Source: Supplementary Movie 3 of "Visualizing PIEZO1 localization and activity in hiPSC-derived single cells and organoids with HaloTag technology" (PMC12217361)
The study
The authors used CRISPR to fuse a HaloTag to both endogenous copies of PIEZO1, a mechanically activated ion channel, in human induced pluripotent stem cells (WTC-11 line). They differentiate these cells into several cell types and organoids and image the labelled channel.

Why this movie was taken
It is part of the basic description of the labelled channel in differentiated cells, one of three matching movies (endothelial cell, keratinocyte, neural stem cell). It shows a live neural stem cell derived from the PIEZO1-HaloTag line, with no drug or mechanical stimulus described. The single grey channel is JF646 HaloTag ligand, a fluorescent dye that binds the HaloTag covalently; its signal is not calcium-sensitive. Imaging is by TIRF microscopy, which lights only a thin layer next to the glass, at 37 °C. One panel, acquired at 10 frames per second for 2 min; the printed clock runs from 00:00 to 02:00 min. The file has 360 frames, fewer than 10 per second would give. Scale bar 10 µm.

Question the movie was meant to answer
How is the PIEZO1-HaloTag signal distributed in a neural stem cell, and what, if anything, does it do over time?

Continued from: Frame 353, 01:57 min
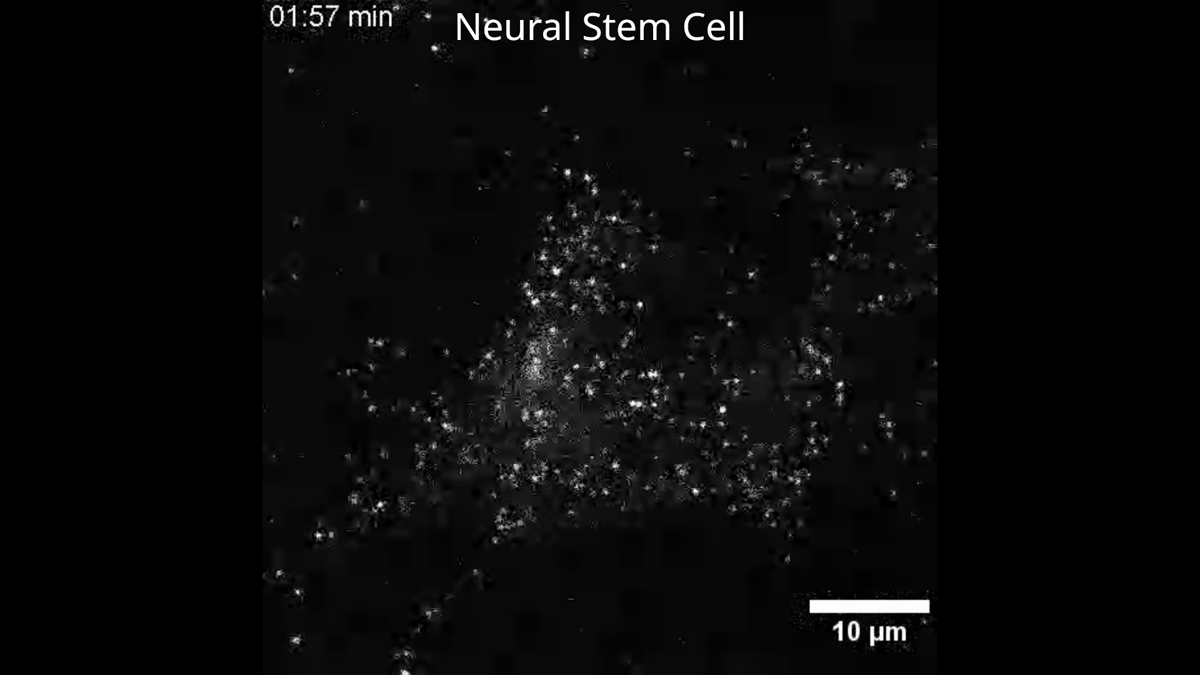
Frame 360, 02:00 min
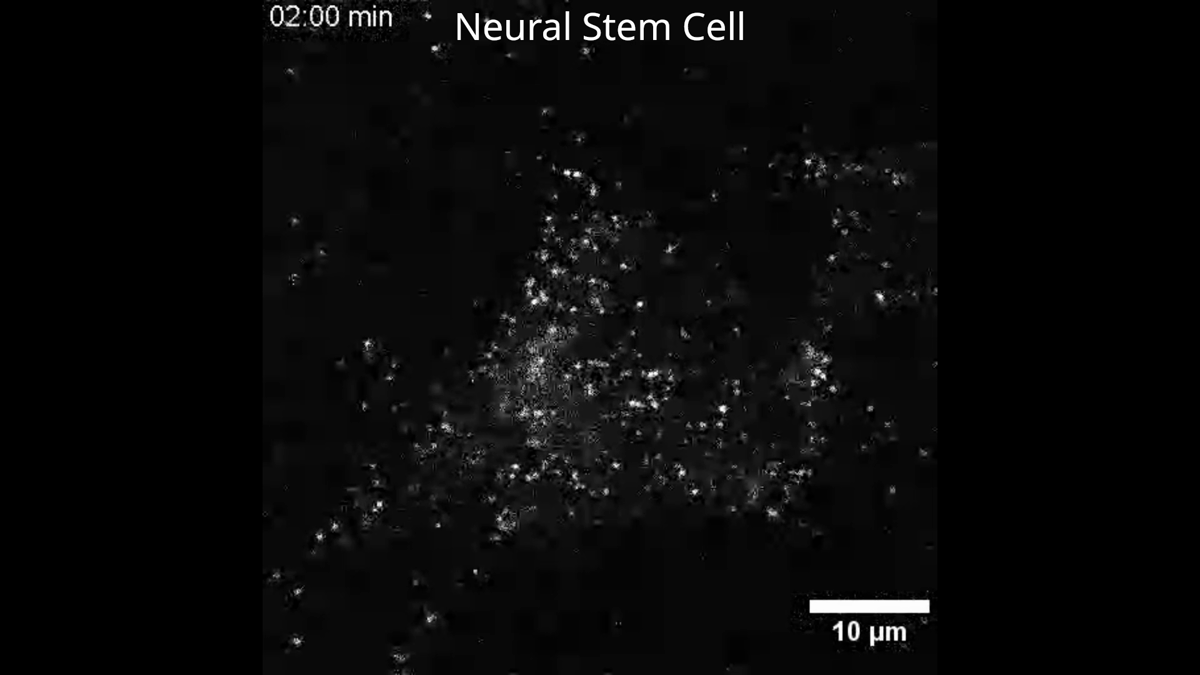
PIEZO1 does nothing new in these last three seconds. Wandering puncta trade places beneath the body and in the broad upper process, while the two rows right of the intense patch, the bright spot farther right and the spot above the rows stay where they were. Their positions hold even as brightness flickers, so confinement or tethering still explains them better than chance encounters, with docked vesicles possible.

Puncta at the right margin remain grouped, so that gathering has lasted about ten seconds, although the membrane there may belong to a neighbour. The lower-right process is still a stub, with almost no puncta where its outer half had been.

Over two minutes, then, this unstimulated cell keeps PIEZO1 spread across its body and processes, mostly mobile with a minority held, while the cell itself changes its footprint: it withdraws its lower-right process by about 5 µm and its upper tip by about 2 µm, and spreads on the left. Channel opening remains untested, because the dye reports only location.

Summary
PIEZO1 is a trimeric cation channel that opens when membrane tension flattens its curved blades. Where it sits, and how freely it moves, affects which parts of a cell can sense force. In this unstimulated neural stem cell, PIEZO1 forms discrete puncta across the body and processes, crowded in the broad upper process and sparser beneath the right of the body. Most puncta change places within seconds, without a visible wave or directed stream. A minority hold: the base of the left process, a spot beside the intense patch and a short row to its right throughout, and one spot farther right that wanders in and stops at about 00:29. The cell meanwhile alters its footprint. Its lower-right process withdraws by about 5 µm, mostly from 00:27 to 00:57, its upper tip by about 2 µm from about 01:14, and its left side spreads. From about 01:42 puncta gather at the right margin. The patch, probably an internal compartment, fades steadily; bleaching could explain that, so I cannot claim channel removal.

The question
The movie answers this partly. Distribution is clear: puncta in body and processes plus diffuse signal in the body at 00:00, and the same broad pattern, dimmer and sparser, at 02:00. Over time most puncta move while others stay: at least a sixth of detected puncta kept within about 0.3 µm for five seconds, far more than chance, but compression makes the true held fraction uncertain. Mobile and immobile PIEZO1 are both known from tracking in other cells (PMC12820997). Diffusion rates and vesicle traffic remain unmeasured. The pattern also follows the cell's changing contact with the glass, which TIRF cannot separate into retraction and lifting. Channel opening is not reported at all.

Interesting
First, a wandering PIEZO1 punctum stops at about 00:29 and stays for the remaining minute and a half, a second stops at about 01:38, and a row to the right of the patch holds from start to end. Actin, adhesions or docked vesicles could capture them. I am fairly sure they hold, but unsure why. Tracking raw frames with labelled paxillin, actin and endosomes, then disrupting actin, would test this.

Second, the cell withdraws its lower-right process and upper tip while spreading on the left. In keratinocytes, PIEZO1 enrichment accompanies and promotes retraction (PMC8577841); here the lower-right process shows no obvious enrichment before it withdraws. I am confident of the footprint change, less of its cause. A membrane dye and calcium imaging would show whether the process retracts or lifts, and whether PIEZO1 opens there.

Third, PIEZO1 more than doubles at the right margin between about 01:42 and 01:50, where a neighbour lies. This could be gathering at a contact, or membrane settling onto the glass. Confidence in the rise is high, in its meaning low; a membrane marker and a junction label would distinguish these.

